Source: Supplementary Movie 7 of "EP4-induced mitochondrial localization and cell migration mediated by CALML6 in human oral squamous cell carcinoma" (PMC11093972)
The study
The authors culture the human oral squamous cell carcinoma line HSC-3 and test what signalling through EP4, a prostaglandin E2 receptor, does to calcium, mitochondria and cell migration.

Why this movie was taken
It is a scratch (wound healing) assay using an EP4 agonist and an antioxidant. Confluent HSC-3 monolayers in 24-well plates were scratched with a 1000 µl pipette tip, washed and filmed in bright field; there is no fluorescent marker. Four panels, left to right by label: CTRL (control); ONO-AE1-437 (the EP4 agonist, used at 1 µM); NAC (N-acetyl-L-cysteine, an antioxidant; dose not given); and ONO-AE1-437 + NAC. The methods say scratch assays were compared at 0 and 10 h; the frame interval and total length of this movie are not stated, and no clock or scale bar is visible.

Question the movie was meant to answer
How do the EP4 agonist and NAC, alone or together, affect movement of HSC-3 cells into the scratch, if at all?

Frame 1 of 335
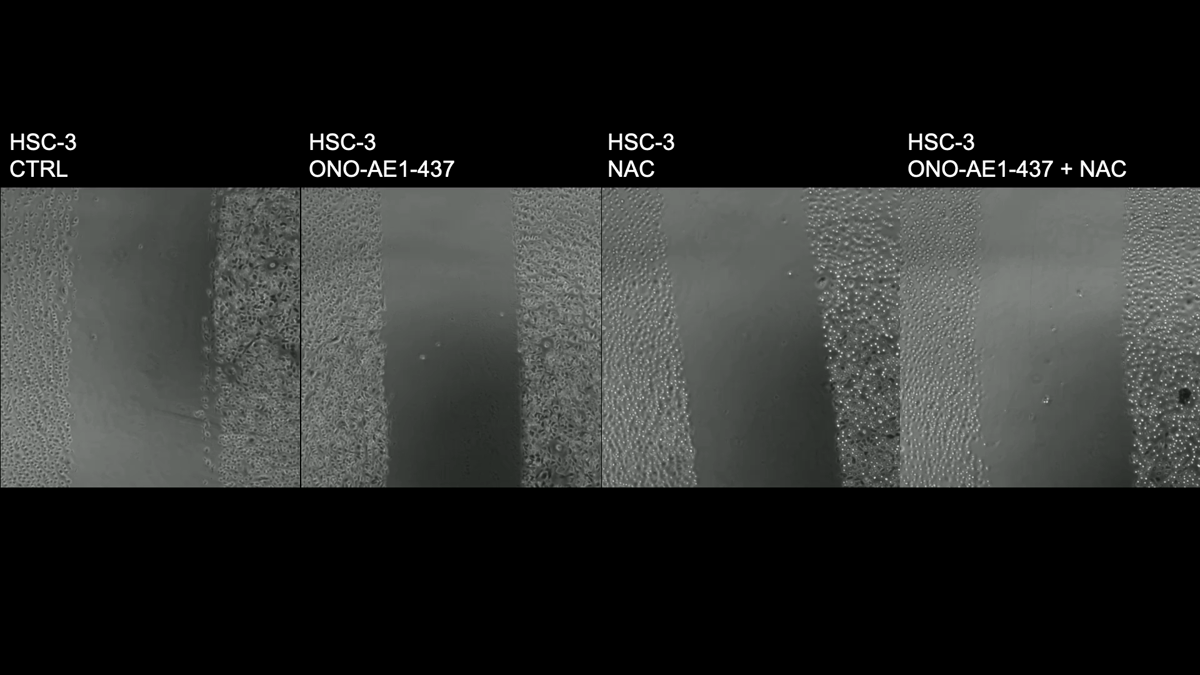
HSC-3 oral carcinoma cells form crowded epithelial sheets on either side of a freshly scraped, almost cell-free strip. In epithelial cultures generally, losing neighbours on one side frees edge cells to extend actin-driven lamellipodia, grip the substrate through integrins and crawl inward, with the cells behind following. The experiment asks whether EP4 changes that advance. EP4 is known mainly for raising cAMP through Gs; this study also links it to calcium and mitochondria. NAC supplies cysteine for glutathione and scavenges some oxidants, so if EP4 acts through mitochondrial reactive oxygen species, NAC should blunt the agonist's effect; NAC alone tests whether basal migration needs oxidants too.

Migration has barely begun: all four sheets end in fairly sharp margins without broad advancing protrusions, and the gaps are similarly wide, so the starting conditions are roughly comparable. The few round bodies in the agonist gap are probably scratched-off cells or debris. The sheets already differ, though. Many cells in both NAC cultures look bright and rounded, most clearly along one side, whereas control and agonist cells look flatter and more tightly packed. NAC may be weakening adhesion or stressing the cells, since it is a thiol reductant and acidifies unbuffered medium, but plating differences or uneven illumination could contribute. Slower closure with NAC would therefore not by itself prove a role for oxidants.

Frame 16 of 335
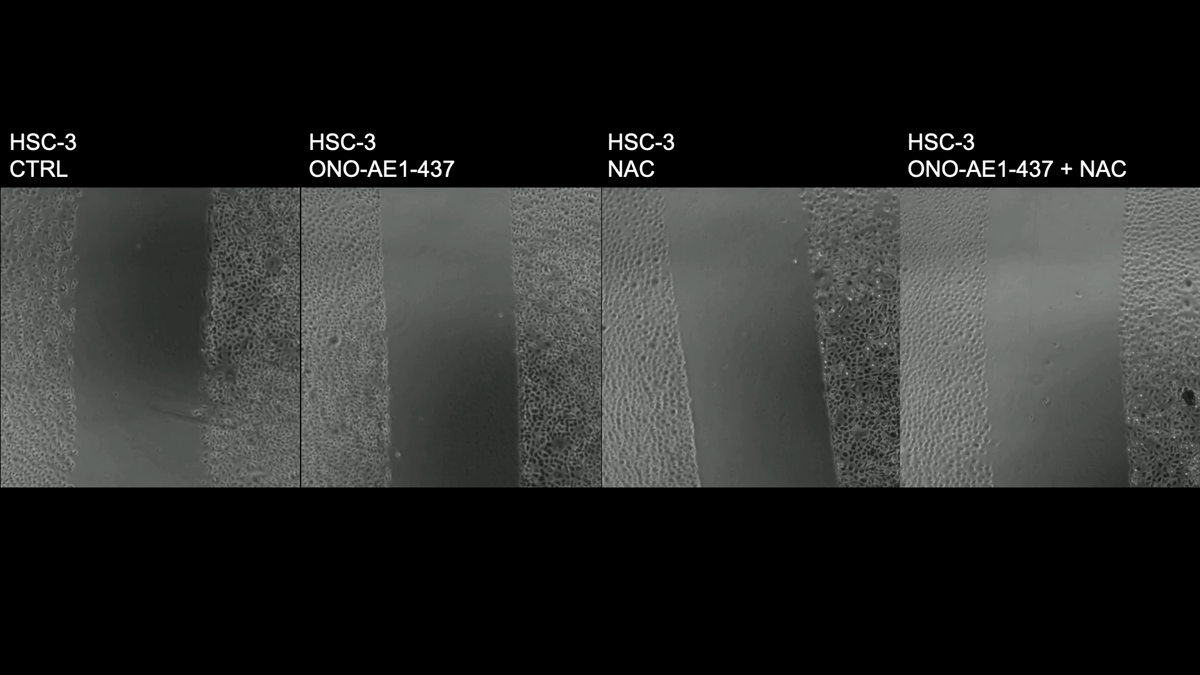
The HSC-3 sheets are settling and re-spreading after the scratch more than they are migrating. Everything stays fixed until a single step just before this frame, so each recorded image is probably held for many movie frames, and the abruptness is not a biological speed.

Across that step, most of the bright, rounded cells in both NAC cultures give way to flatter, polygonal cells packed in a cobblestone sheet. Such recovery probably reflects renewed integrin adhesion and cell-cell contact after washing, cooling or medium change. Focus and lighting shift too, so part of the change may be optical. The earlier suggestion that NAC weakens adhesion or stresses the cells now looks less likely, at least as a lasting effect.

Control cells become more irregular and elongated, and the loose cells along one margin now join the sheet more continuously. All four gaps remain wide, with margins advancing little if at all, so no effect of EP4 or NAC on closure can yet be seen.

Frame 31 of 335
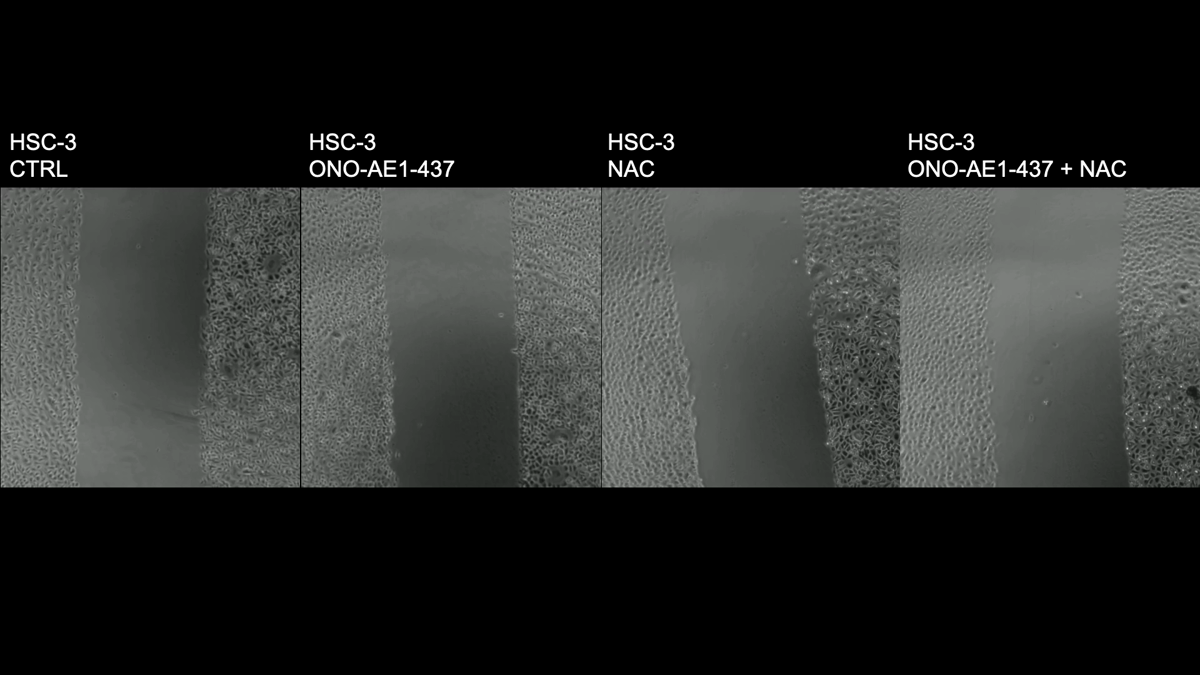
The edge cells have begun collective migration, although the sheets have advanced only slightly. The change again comes as one step between held images. In the control, HSC-3 cells fill the notches and sparse patches along the looser margin, leaving a more continuous front slightly further into the gap; the opposite margin also creeps inward. Forward crawling by cells behind the edge, together with spreading, probably closes these spaces before the whole front moves.

With NAC alone, the previously straight margins become scalloped as small groups of cells bulge forward, suggesting that some edge cells are gaining traction sooner than their neighbours. These cells probably pull on followers through intact junctions, with Rac-driven actin protrusion at the front, but neither is resolved here. NAC therefore does not prevent the start of movement.

The combined culture advances at least as far as control, mainly from one side, and narrows its gap by about a twentieth. The agonist fronts move least in this step. EP4 activation therefore gives no early lead here, and such small differences cannot establish whether EP4 or oxidants alter migration.

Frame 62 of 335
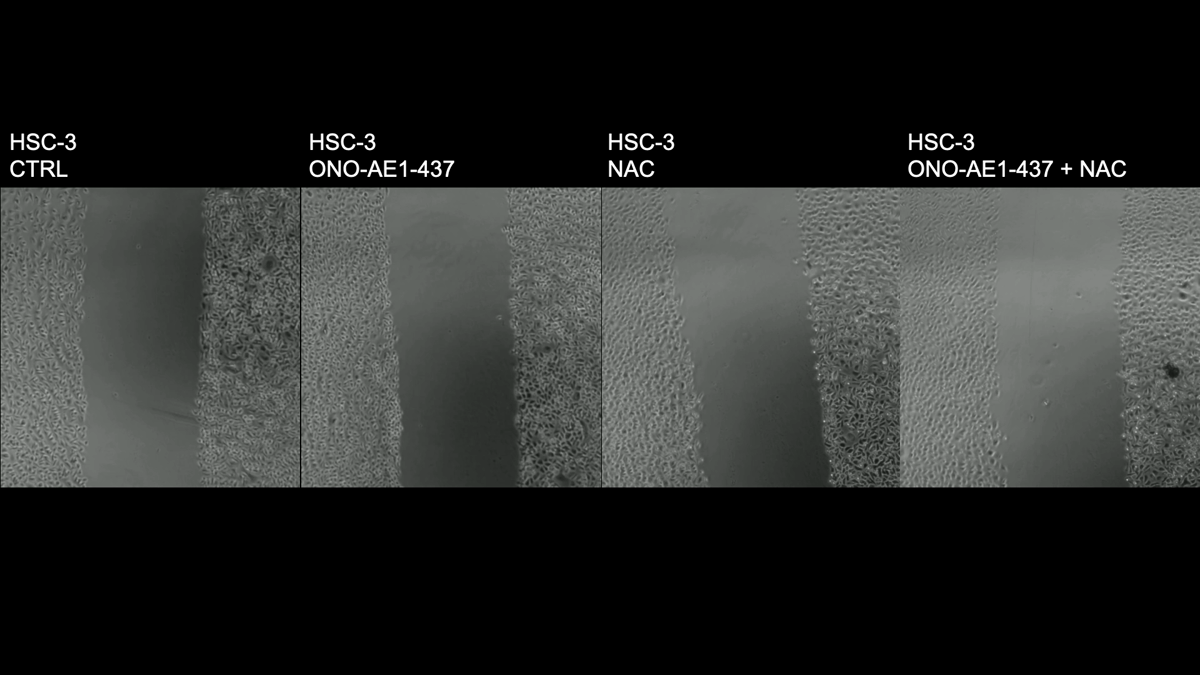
All four HSC-3 sheets are now advancing as cohesive fronts, through two successive held images. Control cells move inward from both sides and narrow the gap by about 7%, with no cells breaking away. The agonist culture, which moved least in the previous step, now narrows by about 8%, and the two NAC cultures by about 5% each. Neither EP4 activation nor NAC has stopped migration, and any difference between treatments is still within the unevenness of the margins.

In the combined culture, a few edge cells push ahead on one side by the first step and extend further by the second, making the front ragged. They are probably early leaders, with better traction or less restraint from neighbours, pulling followers through junctions. The dark clump over that sheet shifts much further than the edge, so it is probably loosely attached debris or dead cells rather than a marker of sheet flow. The bodies lying in the gap stay put, so the advance is not stage drift.

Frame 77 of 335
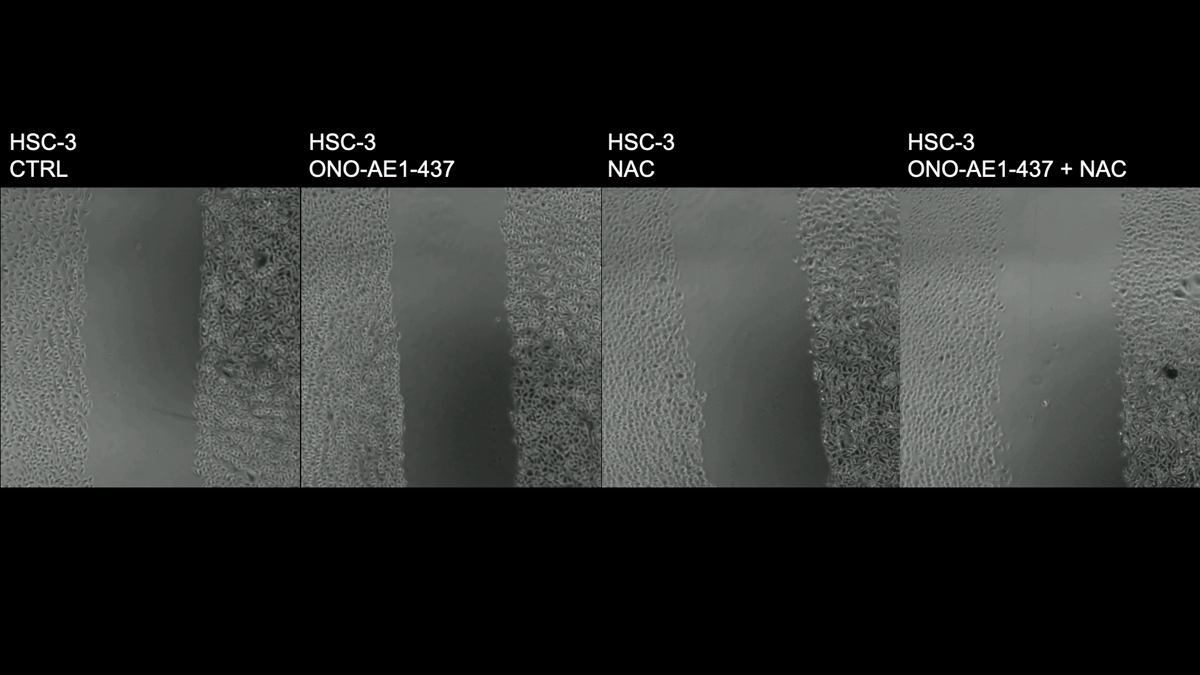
All four HSC-3 sheets keep creeping inward, by well under a cell width in the one new image. In the control, both margins gain only about a quarter of a cell width, and small bodies in the gap hold their positions, so this is cell movement rather than drift. Cells behind the front also change position and orientation, with scattered spindle shapes giving way in places to rounder, more evenly spaced cells. Followers therefore seem to be crawling and rearranging along with the edge, rather than being passively stretched, though individuals cannot be followed across the step.

The agonist front advances slightly on both sides and narrows its gap by about 5%, roughly twice control's 2 to 3%; the combined culture falls between, and NAC alone matches control. One step this small does not yet separate any treatment from control. Motility without much net advance is plausible early on, while cells are still polarising toward the gap. The dark clump in the combined culture barely moves in this step.

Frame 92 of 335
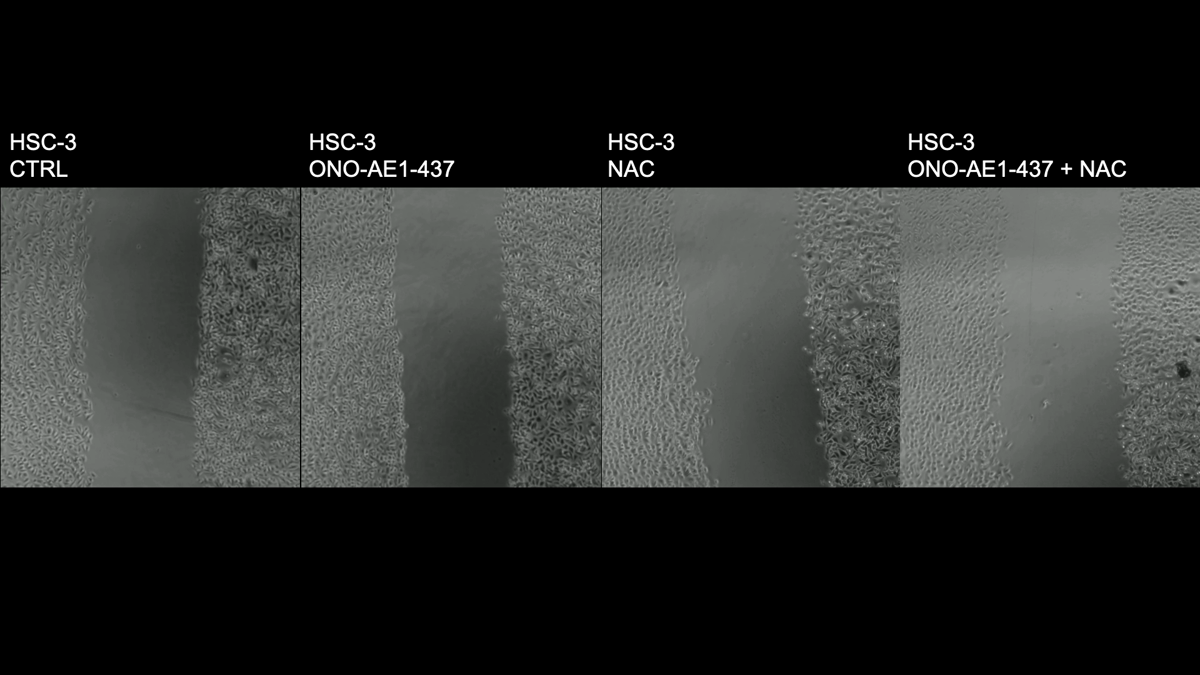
The HSC-3 sheets are reorganising internally more than they are gaining ground, again in a single step between held images. In the control, many cells behind one margin become more elongated and loosely grouped into aligned patches, while the front gains less than a cell width and stays notched. Neighbours probably orient one another through contact and junctional tension. Because many long axes lie oblique or parallel to the wound, much of their crawling may not yet carry the sheet inward.

The agonist front creeps in from both sides, perhaps slightly more than control, but the difference is within the raggedness of the margins. With NAC alone, small groups of edge cells bulge further forward, and the combined culture also inches inward, so oxidant scavenging still does not block migration.

The dark clump shifts again, this time away from the gap while its sheet advances, which supports loosely attached debris rather than part of the sheet.

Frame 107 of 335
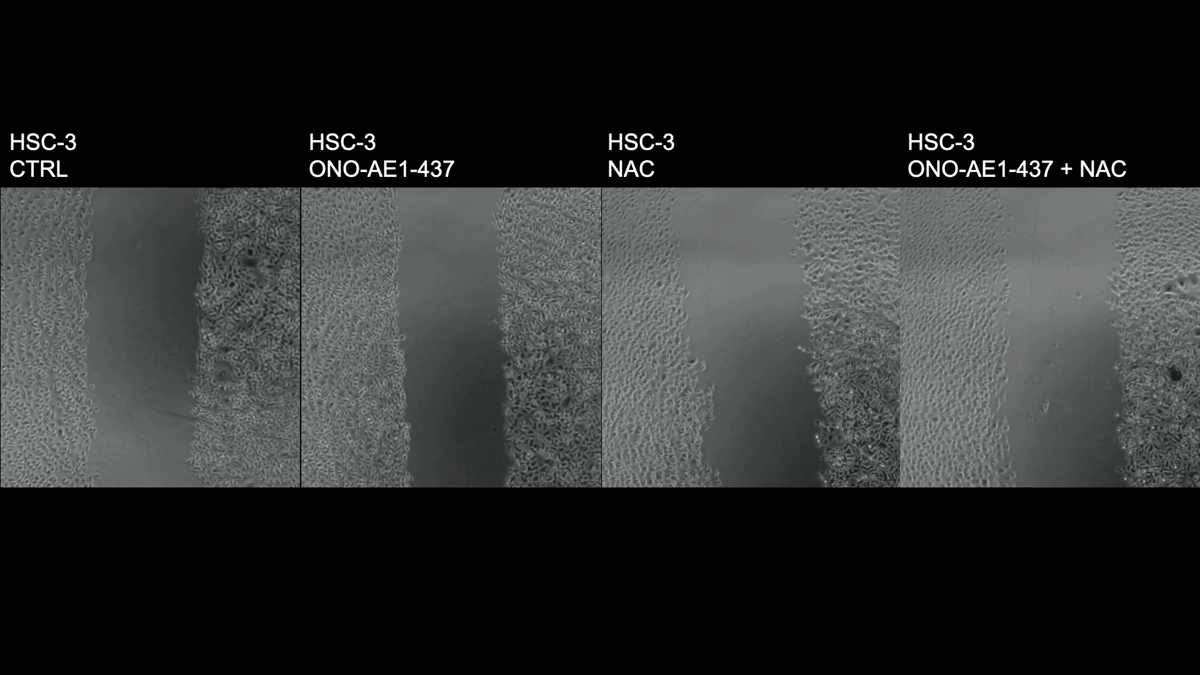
HSC-3 cells in the NAC culture are repairing their own sheet while its front inches forward. A small cell-free patch several cell widths behind one margin, clear in the previous frame, is now largely filled with packed cells. Neighbours probably crawled and spread into it from all sides, as epithelial cells generally do at any free edge, so NAC leaves this motility intact. Some crawling is therefore spent inside the sheet, where a gap-width measurement would miss it.

Along that margin most cells gain less than a cell width, but a short strand of bright cells now reaches about a cell further into the gap. Their brightness suggests they are rounded and poorly spread, so they may be a loosely attached chain rather than strong leaders. Two isolated cells ahead of the sheet barely move, which argues against drift.

The agonist sheets again creep in from both sides, narrowing their gap by about 7 to 8%, against about 3% in control and NAC alone. This hints at faster closure with EP4 activation. The combined culture narrows by about 5%, nearer the agonist than control in this step, so NAC is not visibly blunting the agonist here.

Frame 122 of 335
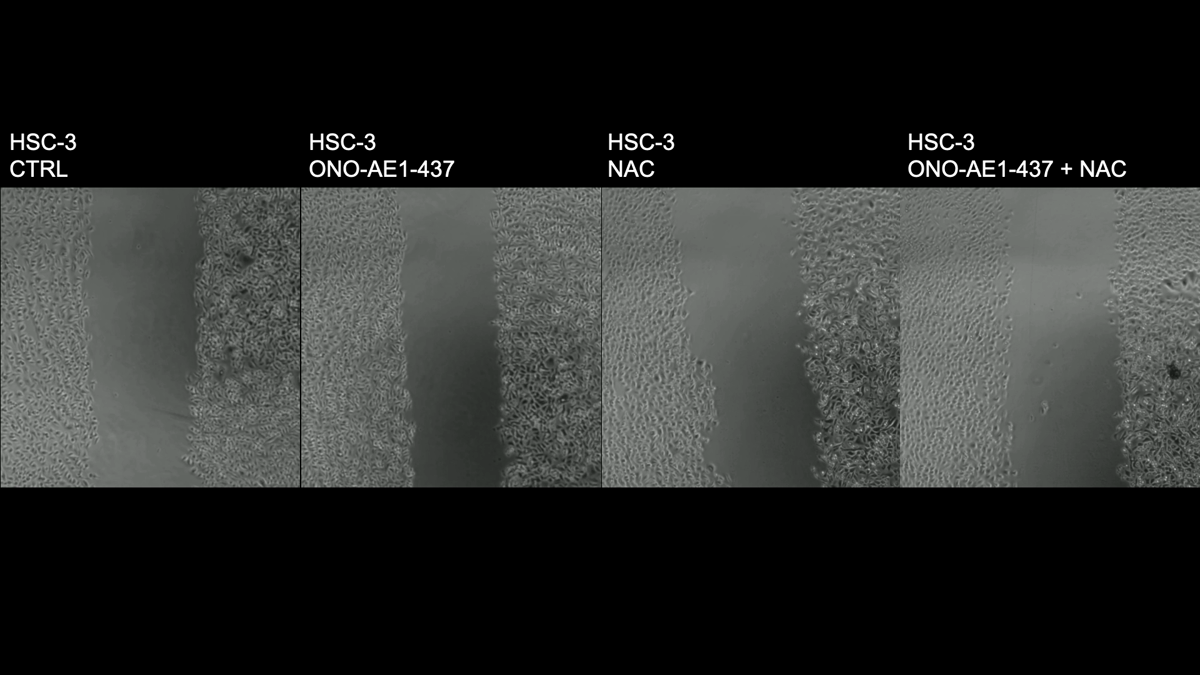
HSC-3 cells in the NAC culture are loosening and reorienting within one sheet while its front catches up with the strand that had run ahead. In the single new image, the strand's tip stays put while margin cells beside it fill in by up to about a cell width. This supports a poorly spread, weakly attached chain: it is not pulling followers, and the neighbours are probably crawling on their own traction.

Behind that margin, ordered rows give way to more elongated cells in varied directions, with more small bright bodies among them. Those could be cells rounding up for division, or cells losing adhesion; bright field cannot tell these apart, and the shading changes too, exaggerating the contrast. Two isolated cells ahead of the sheet stay in place.

The agonist sheets creep in from both sides again, narrowing their gap by 7 to 8%, while control fronts move least, by about 2 to 3%. Repeated gains in the same direction strengthen the hint that EP4 activation speeds closure. NAC alone narrows by about 6% and the combined culture by about 5%, both more than control, so this step shows no blunting of the agonist by NAC.

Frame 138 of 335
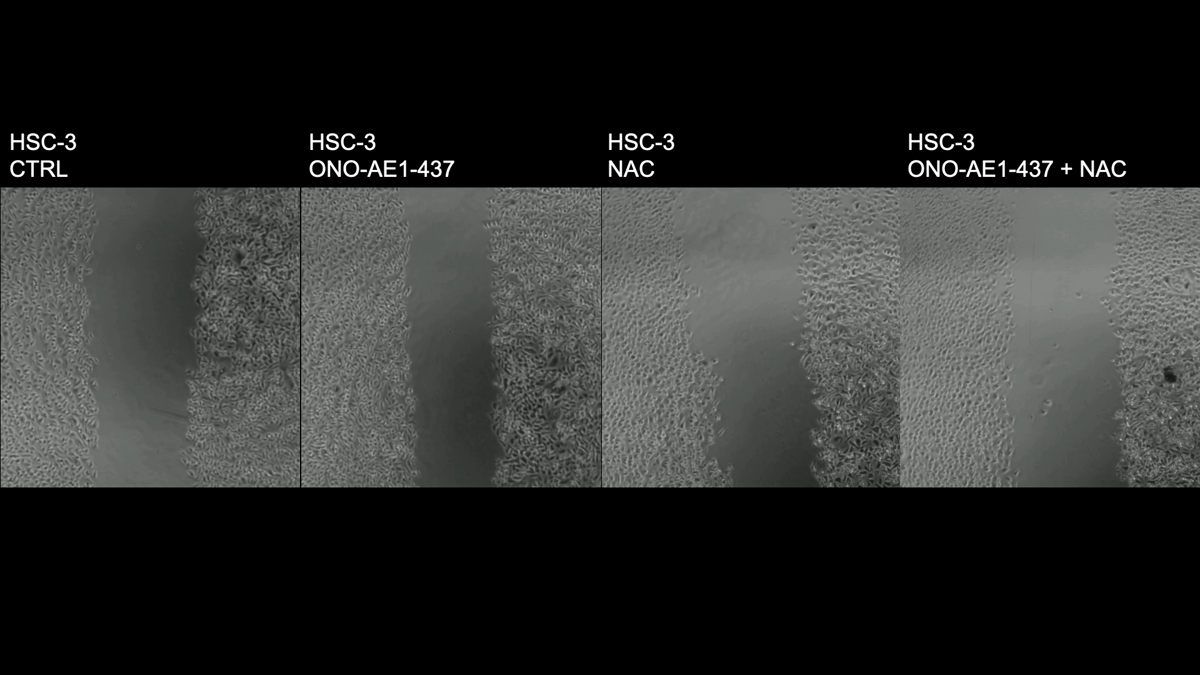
HSC-3 cells in the NAC culture advance from both sides while their sheet regains order, once more in a single step between held images. Along the margin that had looked loosened, many cells now lie in rows pointing toward the gap, and the edge closes up on two outlying cells that hardly move. Cells aligned this way are probably polarised by the free edge, so their crawling should carry the sheet inward. However, the shading shifts across the same area and alters cell contrast, so my earlier reading of loosening and rounding there was probably partly optical. The opposite NAC front gains up to about a cell width.

The agonist sheets again narrow their gap from both sides, by about 11% against roughly 4% in control. Its gap, which began about as wide as control's, is now clearly smaller, which fits EP4 activation speeding migration. The combined culture scarcely moves in this step, consistent with NAC blunting the agonist, although it had kept moving in the previous two; NAC alone clearly does not stop basal movement.

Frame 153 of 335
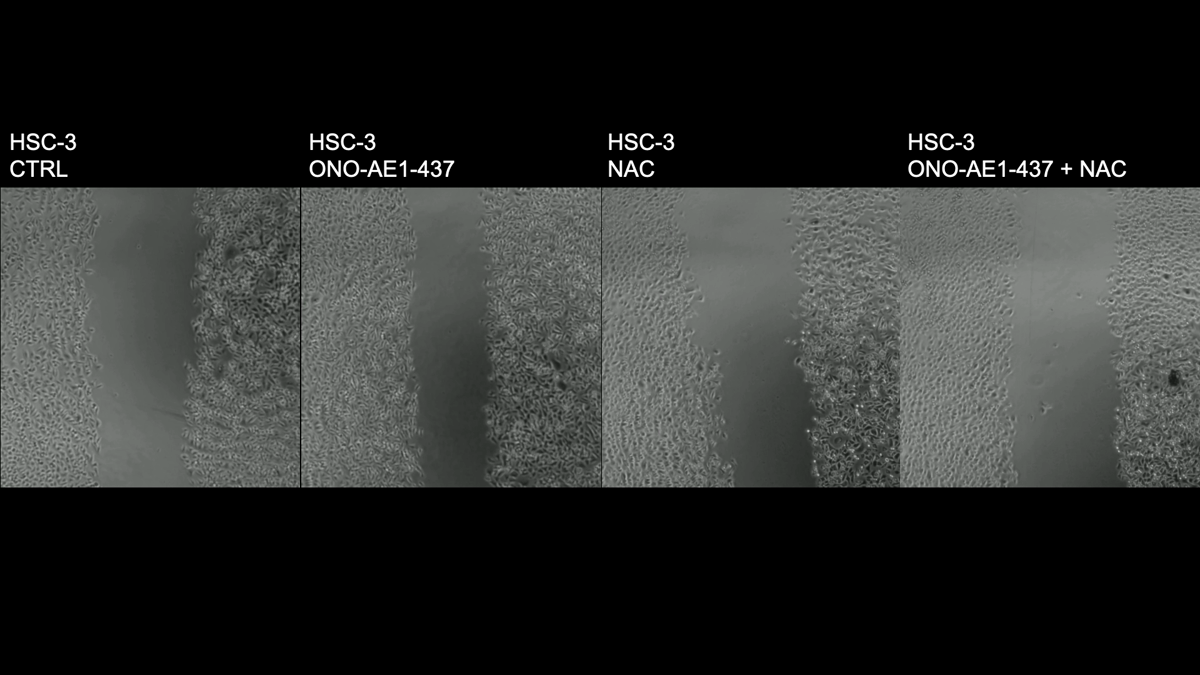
HSC-3 cells treated with the EP4 agonist now show the clearest lead. Both agonist fronts advance along most of their length in the single new image, leaving this gap only about half its starting area, against about two thirds in the other three cultures. Because the sheets stay cohesive, edge cells are probably crawling faster or more persistently, with followers keeping pace; calcium or mitochondrial signalling downstream of EP4 could drive this, but neither is visible here.

Control cells mainly repair their own edge. A sparse notch just behind two protruding cells fills in, and a few cells there reach slightly further forward, while the opposite margin barely moves. A small body in the gap stays put, so this is not drift.

The combined culture gains little on either side and its gap remains about as wide as the control's, strengthening the case that NAC blunts the agonist. NAC alone advances more than control in this step, so basal crawling continues. One well per condition, with ragged margins, still cannot prove either effect.

